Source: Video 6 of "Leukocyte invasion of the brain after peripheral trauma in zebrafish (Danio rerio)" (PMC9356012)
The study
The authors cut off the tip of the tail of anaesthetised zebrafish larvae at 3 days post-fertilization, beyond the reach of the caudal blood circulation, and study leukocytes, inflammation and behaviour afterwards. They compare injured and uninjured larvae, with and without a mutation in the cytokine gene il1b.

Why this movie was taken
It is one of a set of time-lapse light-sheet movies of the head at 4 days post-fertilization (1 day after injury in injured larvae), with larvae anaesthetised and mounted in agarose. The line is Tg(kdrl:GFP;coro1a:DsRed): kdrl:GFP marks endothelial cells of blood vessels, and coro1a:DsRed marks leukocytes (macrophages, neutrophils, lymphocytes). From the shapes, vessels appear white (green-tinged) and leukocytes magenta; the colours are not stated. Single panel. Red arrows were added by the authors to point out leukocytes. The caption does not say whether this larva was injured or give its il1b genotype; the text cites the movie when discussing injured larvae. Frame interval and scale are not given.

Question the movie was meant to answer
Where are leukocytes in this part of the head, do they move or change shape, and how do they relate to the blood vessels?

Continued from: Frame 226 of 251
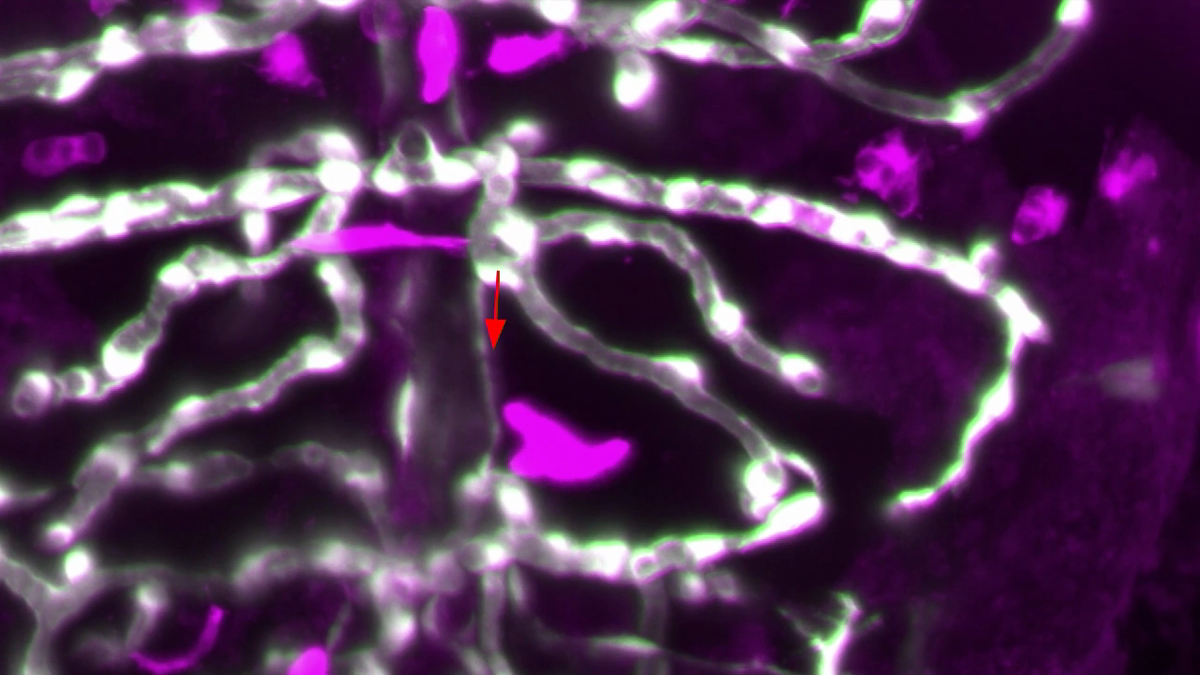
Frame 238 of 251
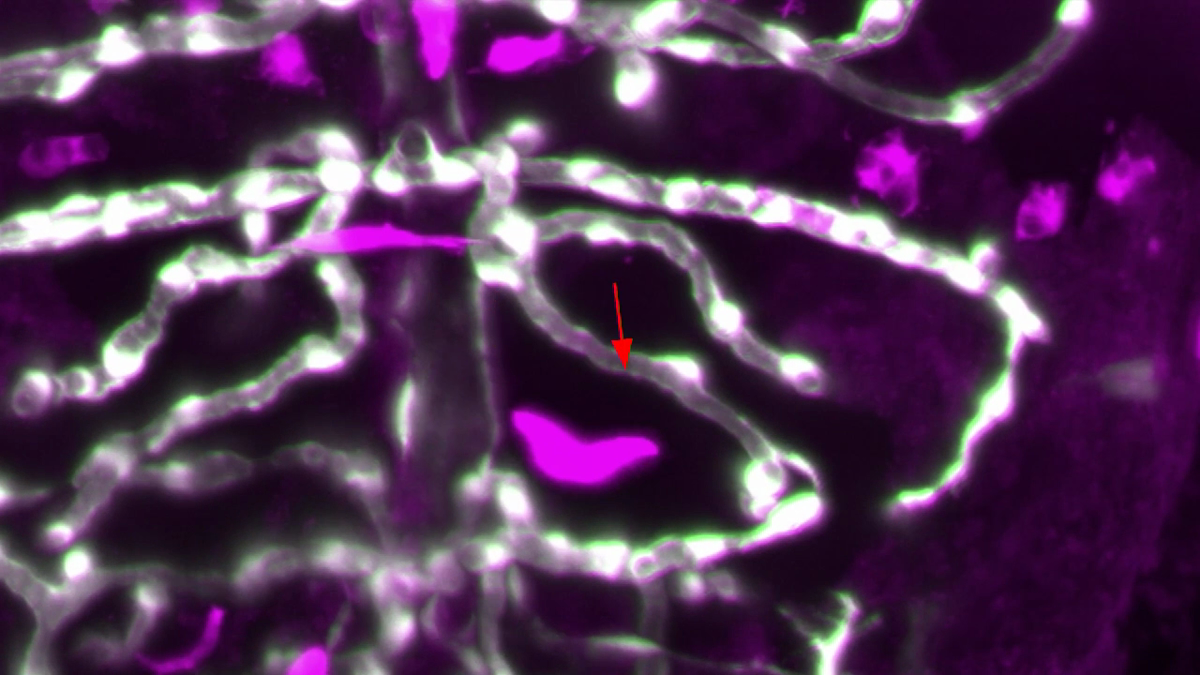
The migrating leukocyte crawls farther from the midline vessel, into the gap between the branches. In a single step, the lower corner of its broad rear pulls in and its front draws out away from the midline, making a smooth crescent. The upper rear tip, still pointing back at the vessel, shifts less, so it probably lets go last. This fits rear contraction pushing cytoplasm into an actin-driven front. The dark gap to the kdrl:GFP margin widens with no visible strand across it, strengthening the case for detachment, though not settling whether the cell was ever inside the lumen.

The authors' arrow now rests on the branch this cell crossed early in the movie, farther out from the midline. It may mark where the cell is heading, but no coro1a:DsRed contact is visible there yet.

The midline leukocyte moves farther from the junctions with a tapering rear, drawing back toward the head by a good part of its own length. A far lateral ragged cell changes its hollows in place. The thin leukocyte stays anchored and the vessels are unchanged.

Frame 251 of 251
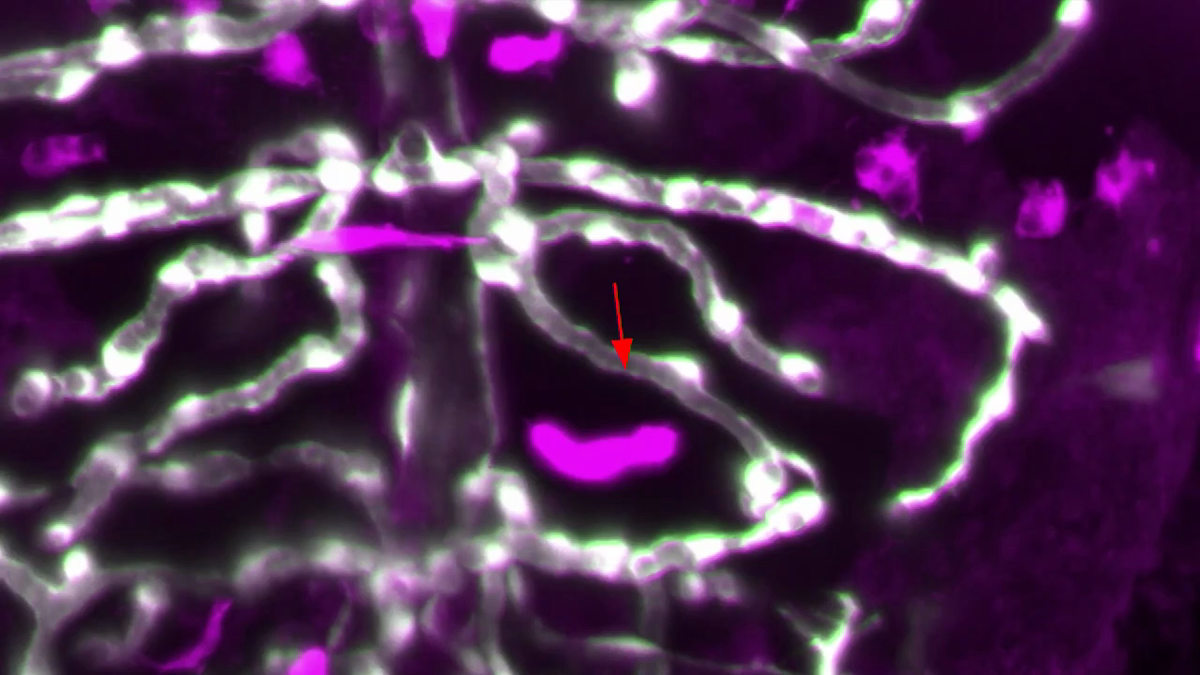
The migrating leukocyte crawls farther into the gap between the branches, ending the movie clear of every vessel outline around it. In one step, the upper rear tip that lagged before pulls in and becomes blunt, while the pointed front swells into a rounded lobe and advances slightly away from the midline. This fits late rear release, with contraction pushing cytoplasm into an actin-driven front. The cell has not reached the arrowed branch, so my suggestion that the arrow marks its destination remains unsupported.

The midline leukocyte's trailing end draws farther from the junctions, while the microglia-like cell thickens and straightens from its crescent. The ragged cells again rearrange their hollows in place, and the thin leukocyte still bridges the midline.

Over the whole movie, one leukocyte crossed a branch, straddled the midline vessel and left, while the endothelial network stayed intact. It slowed at the midline vessel to under a tenth of its length per time point, from about a fifth before, and sped up again as it left, as expected if it adhered or probed there. Reversible crawling on outer vessel surfaces explains this most simply, but entry into and exit from the lumen cannot be excluded. Without injury status or genotype, this behaviour cannot be attributed to the wound or il1b.

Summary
Leukocytes, marked by coro1a:DsRed, patrol the larval head near the mid-hindbrain boundary in different ways around a kdrl:GFP-marked endothelial network that stays intact. Times are frame numbers, because the interval is unknown; the movie holds about 21 distinct time points, each repeated.

One smooth, compact leukocyte starts beside a curved branch (1), crosses most of the neighbouring branch (15–65) and pushes its front over the midline vessel (90). It turns along that vessel and drops the branch (114–126). A second lobe then grows outside the vessel margin and wins (140–165). The cell pulls back (190), detaches (215) and ends in the next gap between branches (251). It travels about 2.7 body lengths and is slowest at the midline vessel. Actin-driven protrusion and rear contraction probably power this.

A thin leukocyte bridges the midline from about 40–65 to the end. Another approaches the junctions along the midline (28–140), rounds up and flattens there, then retreats toward the head (165–251). A far lateral ragged cell extends a process toward the midline and moves its body along it (90–190). Microglia-like and other ragged cells mostly remodel locally. The field drifts between 1 and 65, but the leukocytes also move relative to the vessels.

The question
The movie answers this partly. Leukocytes lie between vessels, across the midline and lateral to the network. They clearly move and change shape: frames 1, 65, 126, 190 and 251 show one leukocyte's passage over a branch, onto the midline vessel and away.

Their relation to the vessels is less clear. The leukocyte overlaps vessel walls repeatedly and finishes clear of them, most simply by crawling along outer surfaces; the midline vessel's margin does not shift measurably as the cell straddles it. Projection cannot exclude entry into the midline vessel (114–126) and exit (140–215). The authors' arrows fit either reading. Effects of injury or il1b cannot be judged, because injury status and genotype are unstated.

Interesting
Two leukocytes reverse near the midline vessel: the migrating cell through competing lobes (126–190), slowing as it does so, and the midline cell after flattening beside a small vessel loop (140–190). They may be testing the vessel surface, or the first may be exiting through the wall. The reversals are clear; the route and any shared cue are uncertain. Full-depth stacks with a luminal dye and a junction reporter could separate these, and an actin reporter could test lobe competition.

The thin leukocyte keeps its bridge across the midline from 65 to 251 while its neighbour migrates. It may be adhering to perivascular surfaces at both ends. Persistence is clear, but contact is uncertain, because the channels are slightly offset. Depth-resolved imaging and laser-cutting one end, looking for recoil, would test it.

The far lateral ragged cell sends out a process whose tip stays in place while the body follows, and by 165 it has left a second body behind (compare 65, 90, 126 and 190). An early waist suggests two cells in contact from the start, with a daughter less likely; the hollows could be phagosomes. These identities are uncertain. Macrophage and microglial reporters, an acidic-compartment dye and a nuclear marker followed through depth would distinguish them.

